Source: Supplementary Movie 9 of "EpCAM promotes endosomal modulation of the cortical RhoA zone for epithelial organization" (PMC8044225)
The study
The authors culture single human intestinal epithelial cells (Caco2) on collagen, with or without knockdown of the epithelial membrane protein EpCAM, and study cell shape, the actomyosin network, and where the active, GTP-loaded form of the small GTPase RhoA is found inside the cell.

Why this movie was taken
It is the control condition (Caco2 shNT, carrying a non-target shRNA) of a live two-colour experiment; a separate movie films EpCAM-knockdown cells. Red is AHPH-mCherry, a location biosensor derived from the C-terminal end of anillin that binds GTP-RhoA. Green is EHD1-GFP, a marker of a fast endocytic recycling pathway; EHD1 is known to act in the scission of tubular recycling endosomes. Single panel, spinning-disc confocal, one image per second for 1 min (61 frames); the printed clock runs from 00:00 to 01:00 (min:s). Playback is 15 frames per second. Scale bar 20 µm.

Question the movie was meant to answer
How do the active RhoA probe and the EHD1-positive compartments move over one minute in a control cell, and how do their positions relate to each other over time?

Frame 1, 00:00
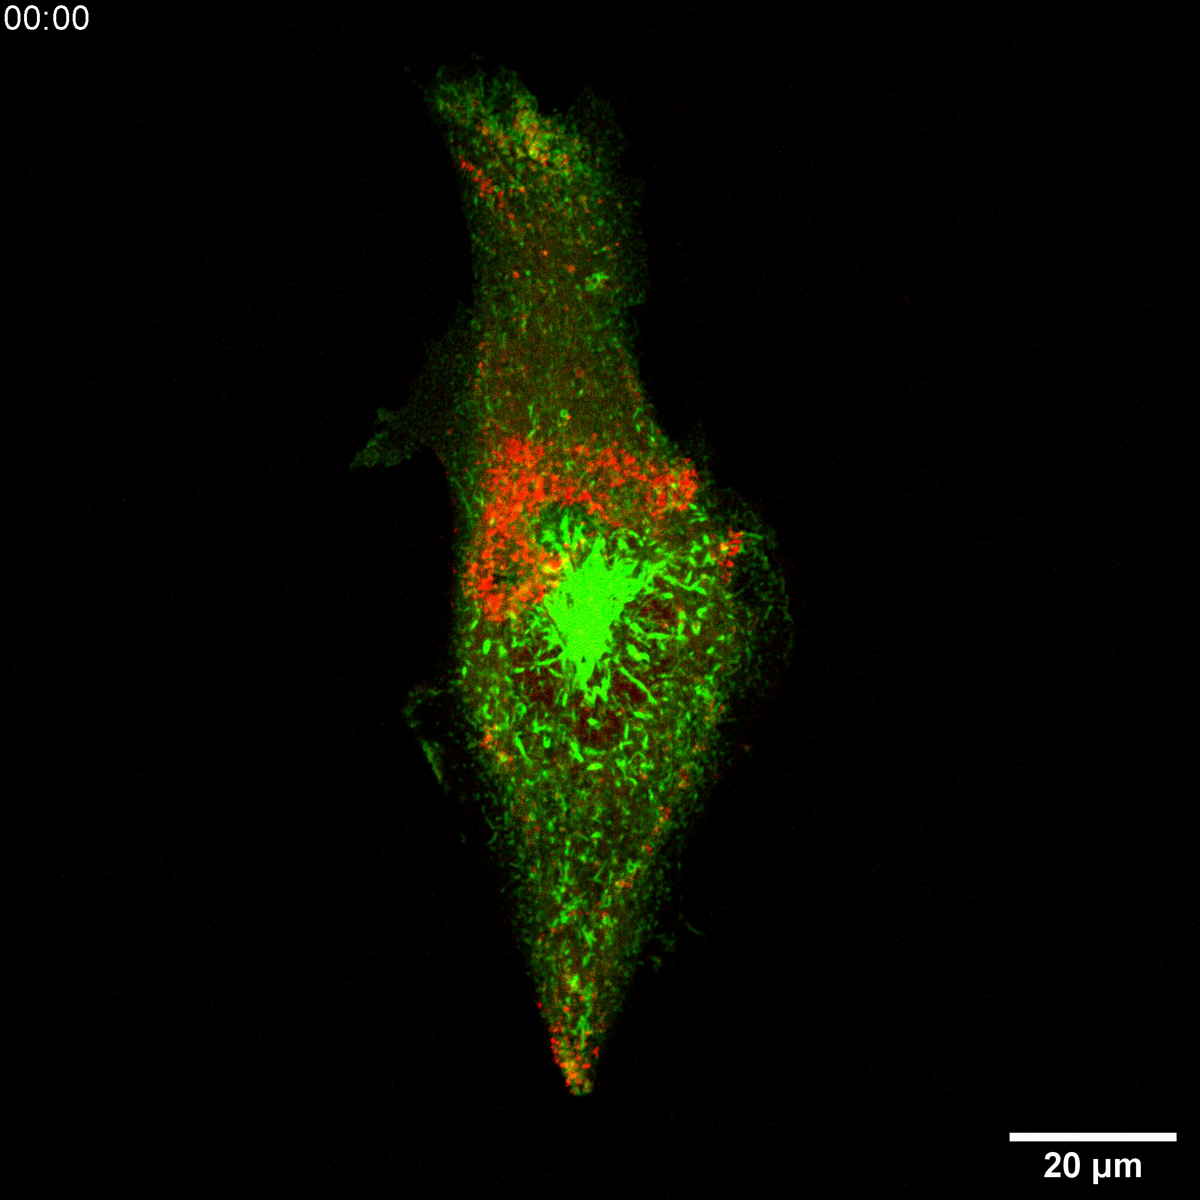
This single Caco2 cell carries two linked systems: RhoA signalling, which drives actomyosin contraction, and endocytic recycling, which returns internalised membrane and its cargo to the surface. RhoA is switched on by GTP loading and then promotes formin-driven actin assembly and, through ROCK, myosin-II activity. From other work, EHD1 oligomerises on tubular recycling endosomes and helps cut them into carriers, so recycling could deliver RhoA or its regulators to particular cortical sites. One minute at one image per second tests whether the two move together, in a cell that still has EpCAM.

The cell is already polarised, with a broad, ruffled end, thin side lamellae and a tapered opposite tip, though one frame cannot tell which way it is heading, if it moves at all. EHD1 fills a dense central hub, probably the pericentriolar recycling compartment, from which tubules radiate, with shorter tubules, puncta and an occasional ring scattered to the periphery. AHPH, reporting GTP-RhoA, concentrates in a granular crescent flanking one side of this hub, with smaller clusters at both cell ends. The two pools mostly lie side by side, overlapping at the hub's edge and in scattered spots; overlap in a single optical plane does not prove a shared membrane.

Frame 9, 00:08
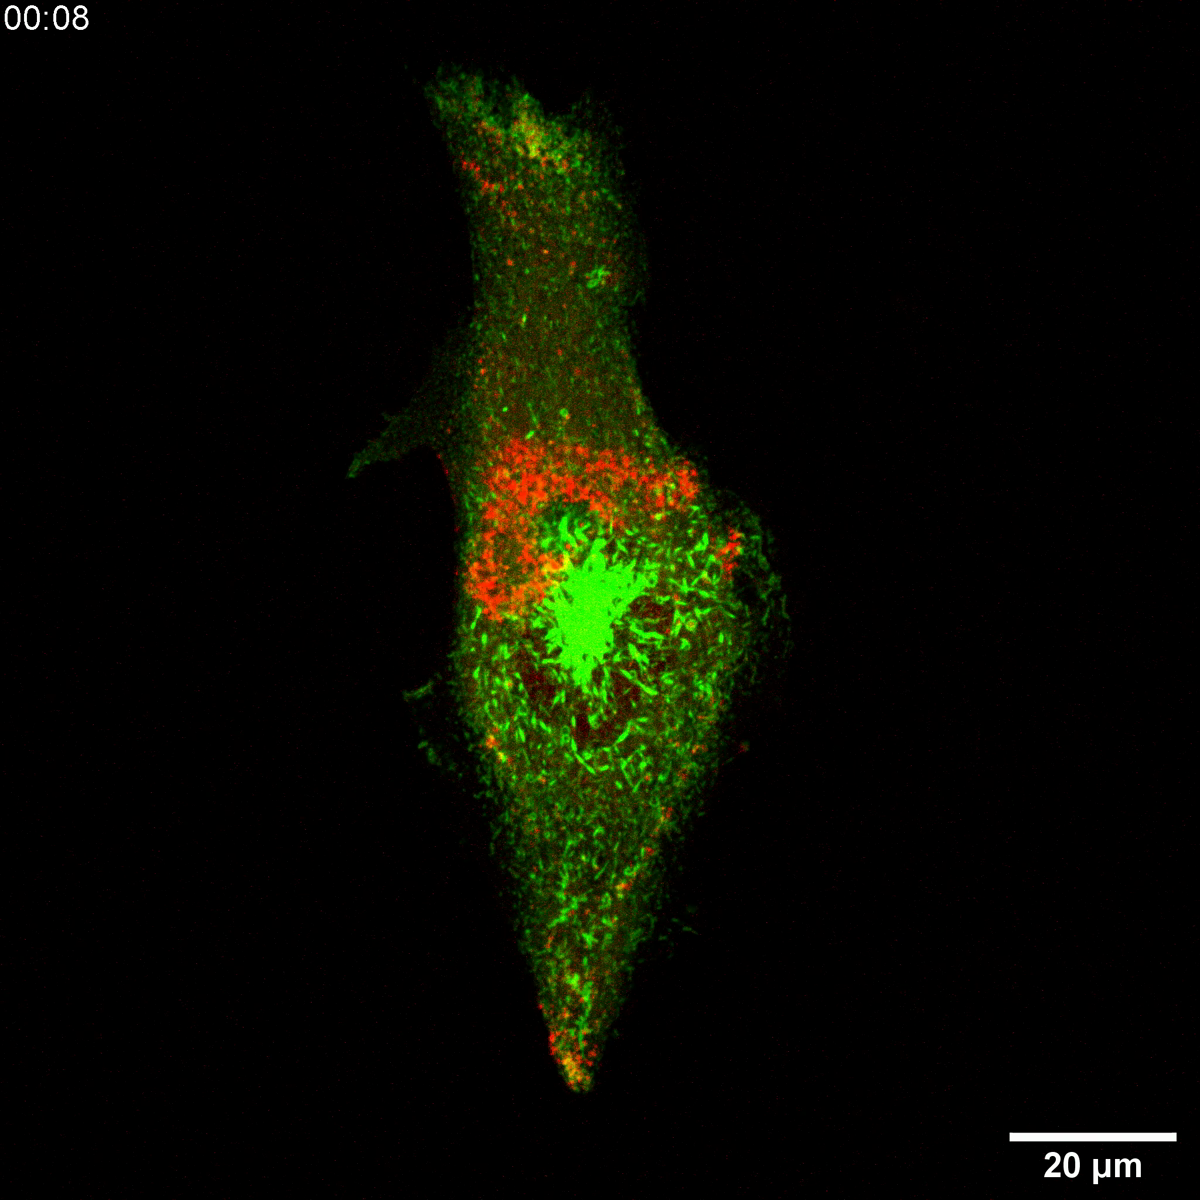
The recycling system is remodelling within seconds, while the larger zone of GTP-RhoA keeps its outline. EHD1 tubules around the hub shift and change shape, and the EHD1-lined rim of the thin flap outside one flank breaks into short pieces as the flap thins. Beyond the AHPH crescent, a tubule chain has become a strand and a separate short rod. This fits scission, but sliding along microtubules or leaving the focal plane could look the same.

Inside the crescent AHPH is already shifting: allowing for bleaching, the arm along the concave edge loses about 15% and the far lobe gains as much. Active RhoA still overlaps EHD1 at the hub's edge. In the neck, one EHD1 ring keeps an AHPH spot beside it. On the hub's other flank, a compact EHD1 body carrying AHPH opens between 6 and 8 s into a ring about 1 µm wide with the AHPH inside it. Both suggest tethering or a shared compartment, though two pairs are weak evidence.

The lamella on the same flank narrows to a point and dims without its tip drawing back, so it is probably thinning or lifting. The cell body barely moves.

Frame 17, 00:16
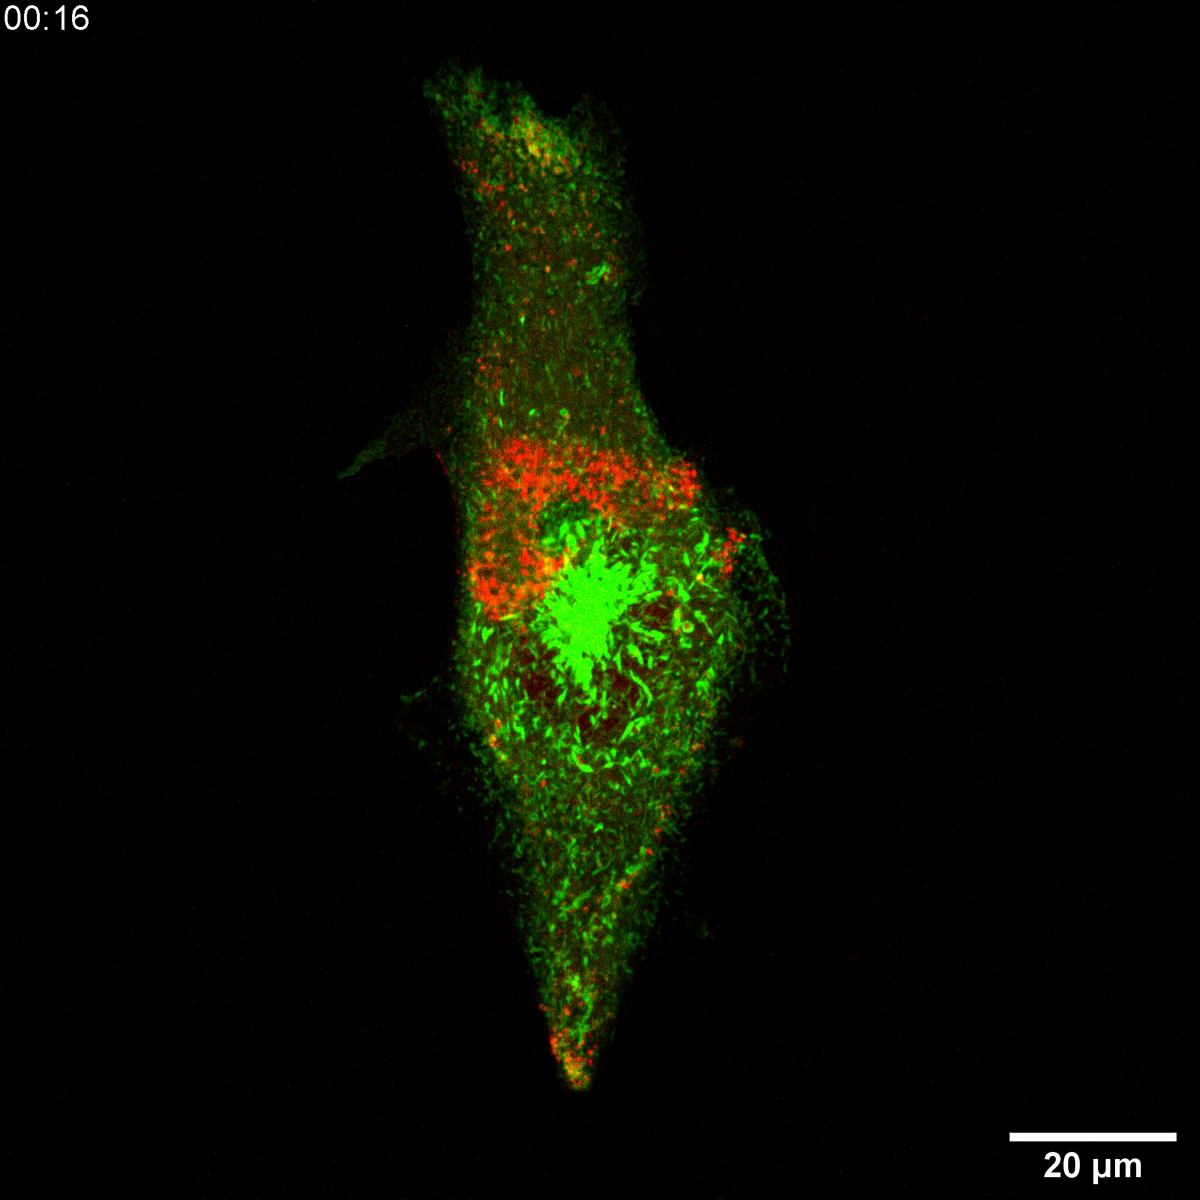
EHD1 tubules keep turning over faster than the active RhoA zone they border. On the crescent's far side, the rod and strand have gone from where they lay, and several separate short rods now occupy that area. At the hub's edge, upright tubules have given way to shorter, blunter pieces. This is the form expected of scission and carrier traffic, but no single cut can be followed.

The AHPH crescent stays in place and overlaps EHD1 mainly at the same hub-edge patch, but it is redistributing. Its outer arm along the concave edge has now lost about a third of its AHPH since the start, beyond bleaching, while the far lobe has gained over a quarter. Local inactivation in one part and retention or reactivation in another could do this.

Two EHD1 rings hold on to AHPH at 16 s. The neck ring keeps its spot alongside, and the ring on the hub's other flank keeps one inside, next to a stout tubule with AHPH spots near both ends. This strengthens the case for tethering at a few sites. AHPH also traces the concave cell edge, where RhoA may support cortical contractility. The flank lamella's tip creeps outward by about 1.4 µm as it narrows.

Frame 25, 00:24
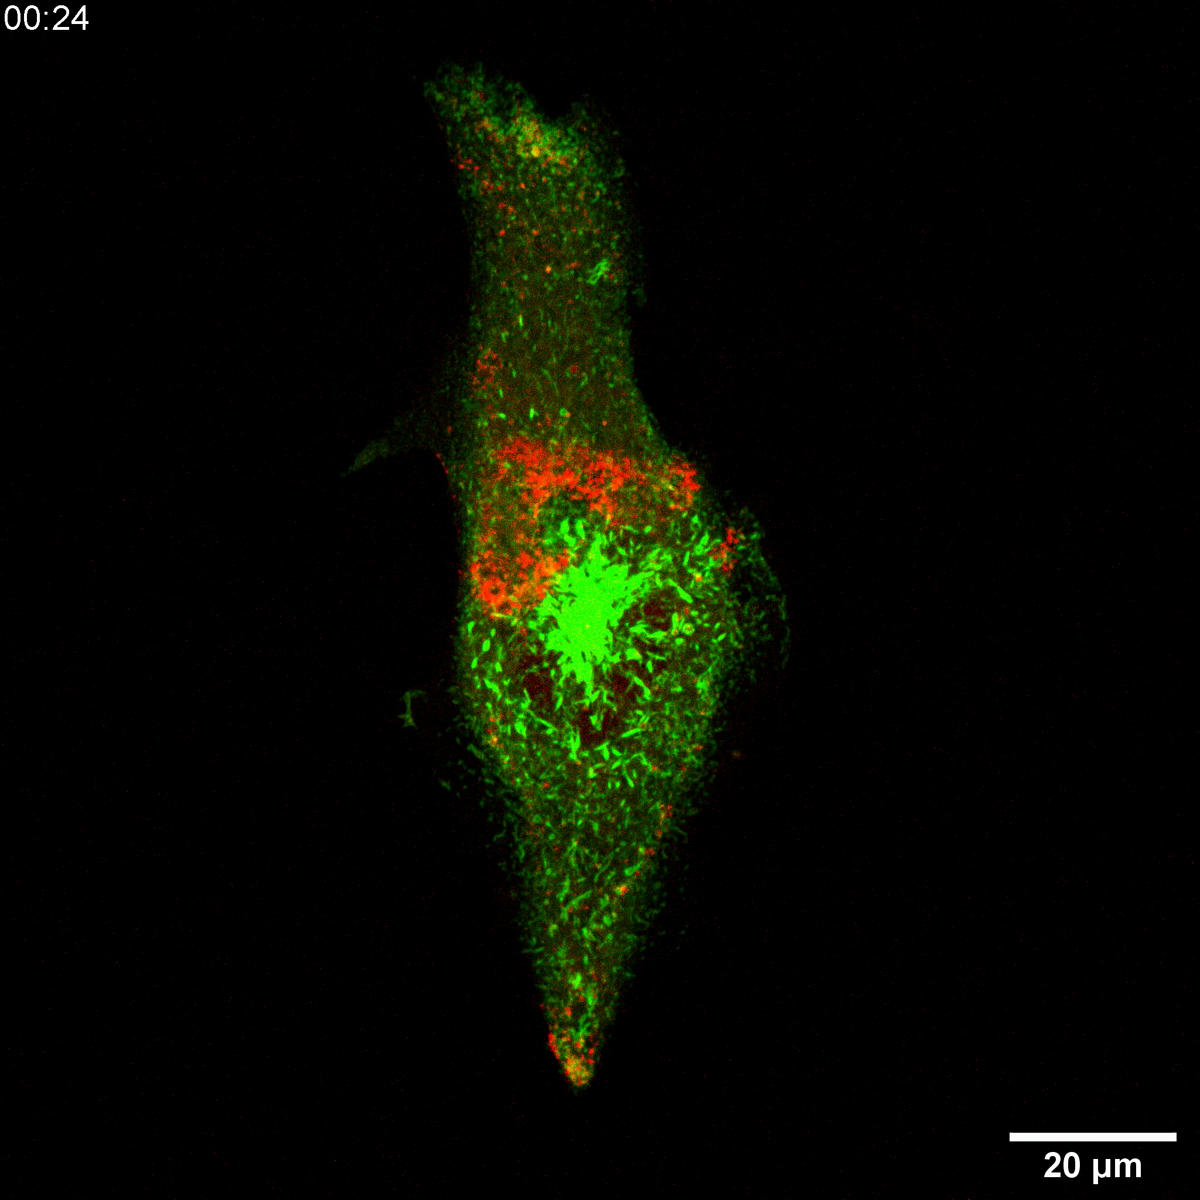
A carrier rich in active RhoA is crossing the neck while the main zone condenses behind it. An AHPH spot without EHD1 travels nearly 6 µm away from the crescent toward the broad end between 13 and 22 s, speeding up to about 0.9 µm/s, a pace that fits motor-driven transport. It coincides with one EHD1 spot for about a second at 20 s and leaves it behind, then reaches a stationary spot that already carries both markers and is still there at 24 s. Brief docking on recycling membranes is likely, though crossing in projection could look similar.

The EHD1 compartments themselves go on reshaping: rods beyond the crescent shorten and turn, and curved tubules on the opposite side of the hub give way to shorter pieces. Fission, sliding or rotation out of the plane could each contribute. Blunt elements at the hub's edge persist.

The AHPH crescent thins further at its outer corner, while the arch and far lobe brighten relative to bleaching and the hub-edge overlap remains. Both EHD1 rings keep their AHPH spots at 24 s.

On the flank below the crescent, an EHD1-bearing strand sharpens along the outer rim of the thin flap that had nearly faded at 16 s. It is probably that rim folding or returning to focus. The other flank lamella no longer advances.

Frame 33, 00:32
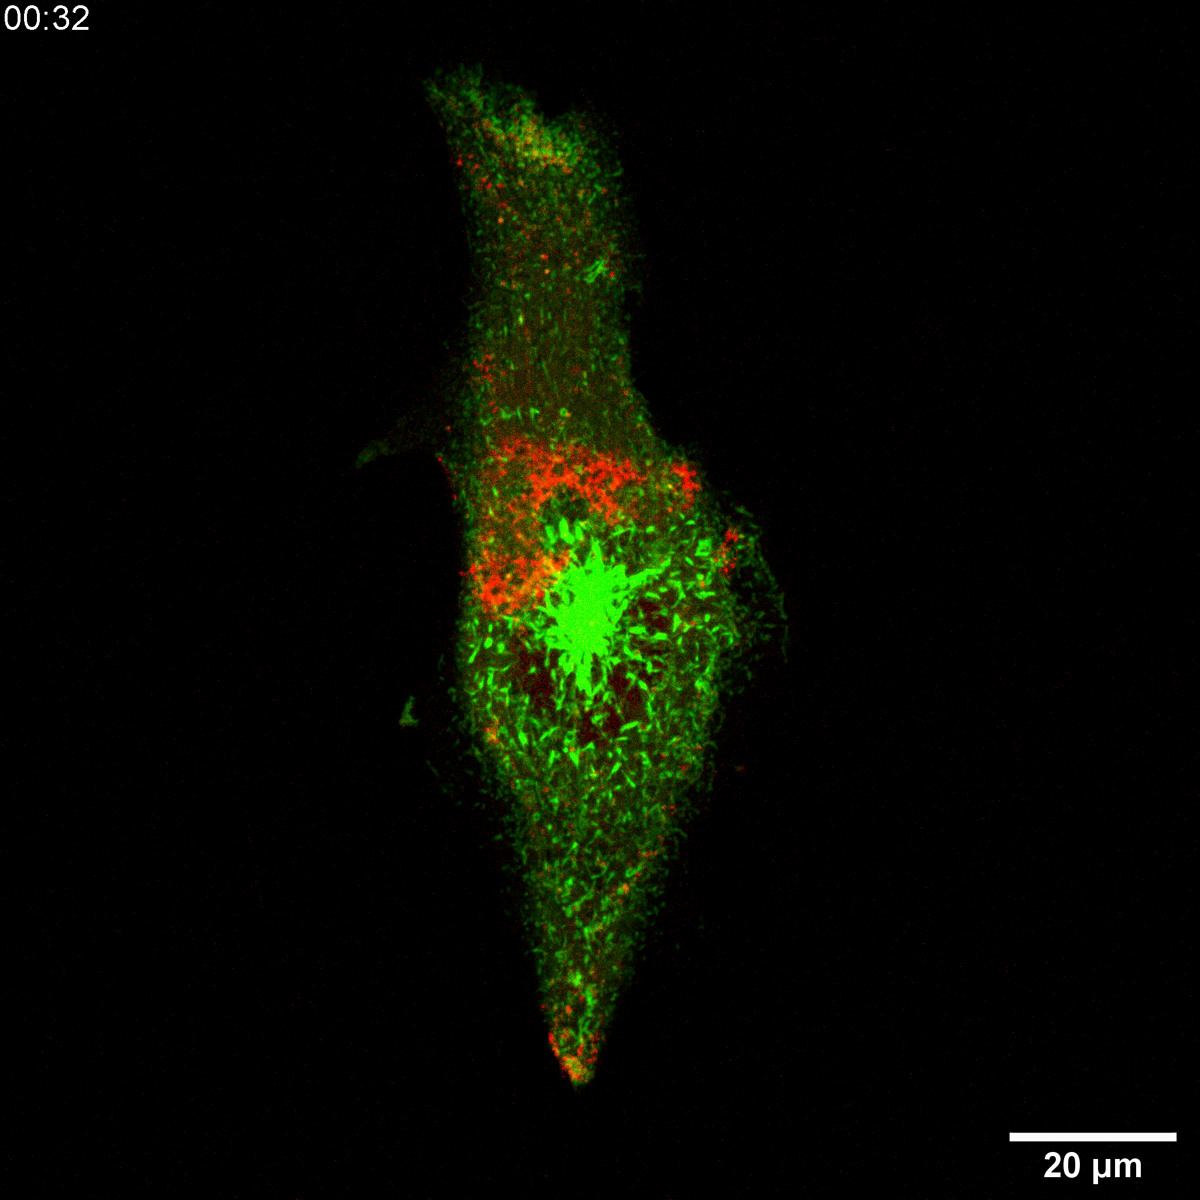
The recycling system keeps reshaping its membranes while the zone of active RhoA persists, but the EHD1 rings and the blunt hub-edge elements show that some compartments are long-lived. Outside the crescent, straight EHD1 rods have given way to bent and hooked forms. Tubule bending, branching or membrane contact could produce these, so not every shape change need be fission. The neck ring still carries its AHPH spot at 32 s, whereas the free spot nearby has disappeared. Farther up the neck, at the stationary spot where the AHPH carrier had arrived, an AHPH spot separates again at 25 to 27 s toward the broad end while a double-labelled spot stays. That contact may be a short stop, although a different spot could have left.

The AHPH crescent loses more of its outer corner, now about 30% down beyond bleaching, but keeps its core and its overlap at the hub's edge, and the far lobe goes on gaining. GTP-RhoA is probably redistributing locally rather than leaving with recycling carriers in bulk.

At the periphery, the flank lamella draws back gradually by roughly 1.5 µm and dims, while the EHD1-bearing strand folds into a compact hook. The tapered tip has retracted about 1.2 µm since the start. AHPH marks the concave edge but is not evident in the hook, so local RhoA-driven contraction remains unproven there.

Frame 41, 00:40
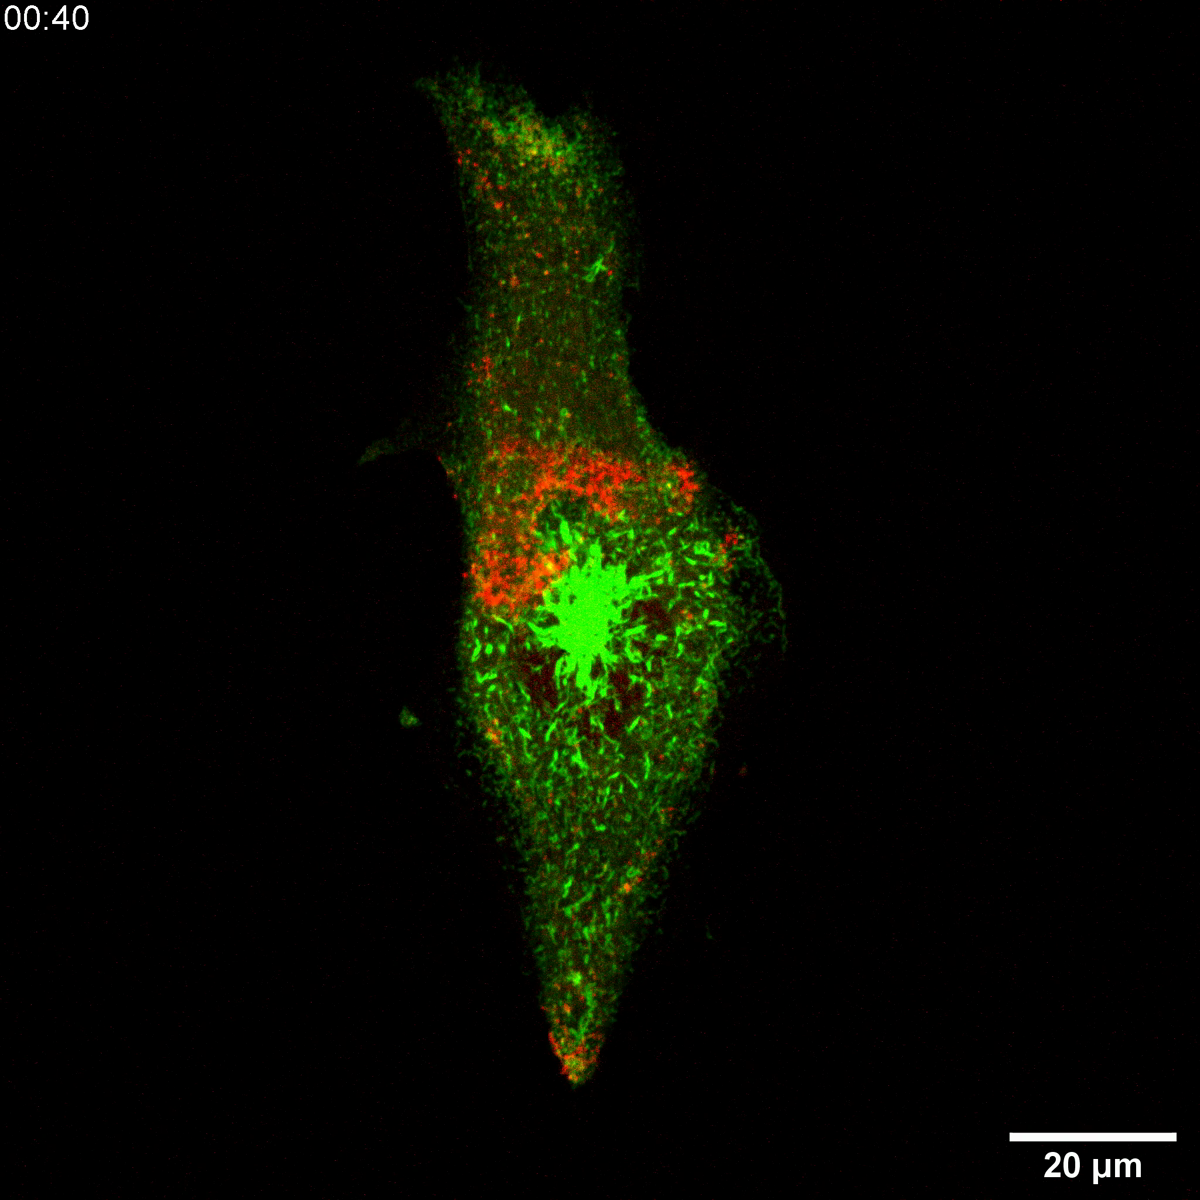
Even the longer-lived EHD1 compartments are now being remodelled, which qualifies my earlier view of the blunt hub-edge elements as stable. One persists and carries a thin tubule from its tip, while its neighbours have shrunk or broken into irregular pieces. On the hub's opposite side, a long radiating tubule that lasted through most of the interval is no longer continuous. Tubule extension probably proceeds alongside scission, though sliding or tilting out of the plane remains possible. The hooked forms beyond the crescent have given way to a short, thick element and scattered puncta.

GTP-RhoA does not follow these changes. The AHPH crescent stays in place, with granules rearranging along its inner border, and still overlaps EHD1 at the hub's edge. The ring and its AHPH spot remain together, so tethering looks like a local exception.

The EHD1-bearing protrusion shrinks to a small spot, probably by folding, retracting or leaving focus. AHPH still marks the concave edge, whose position barely changes.

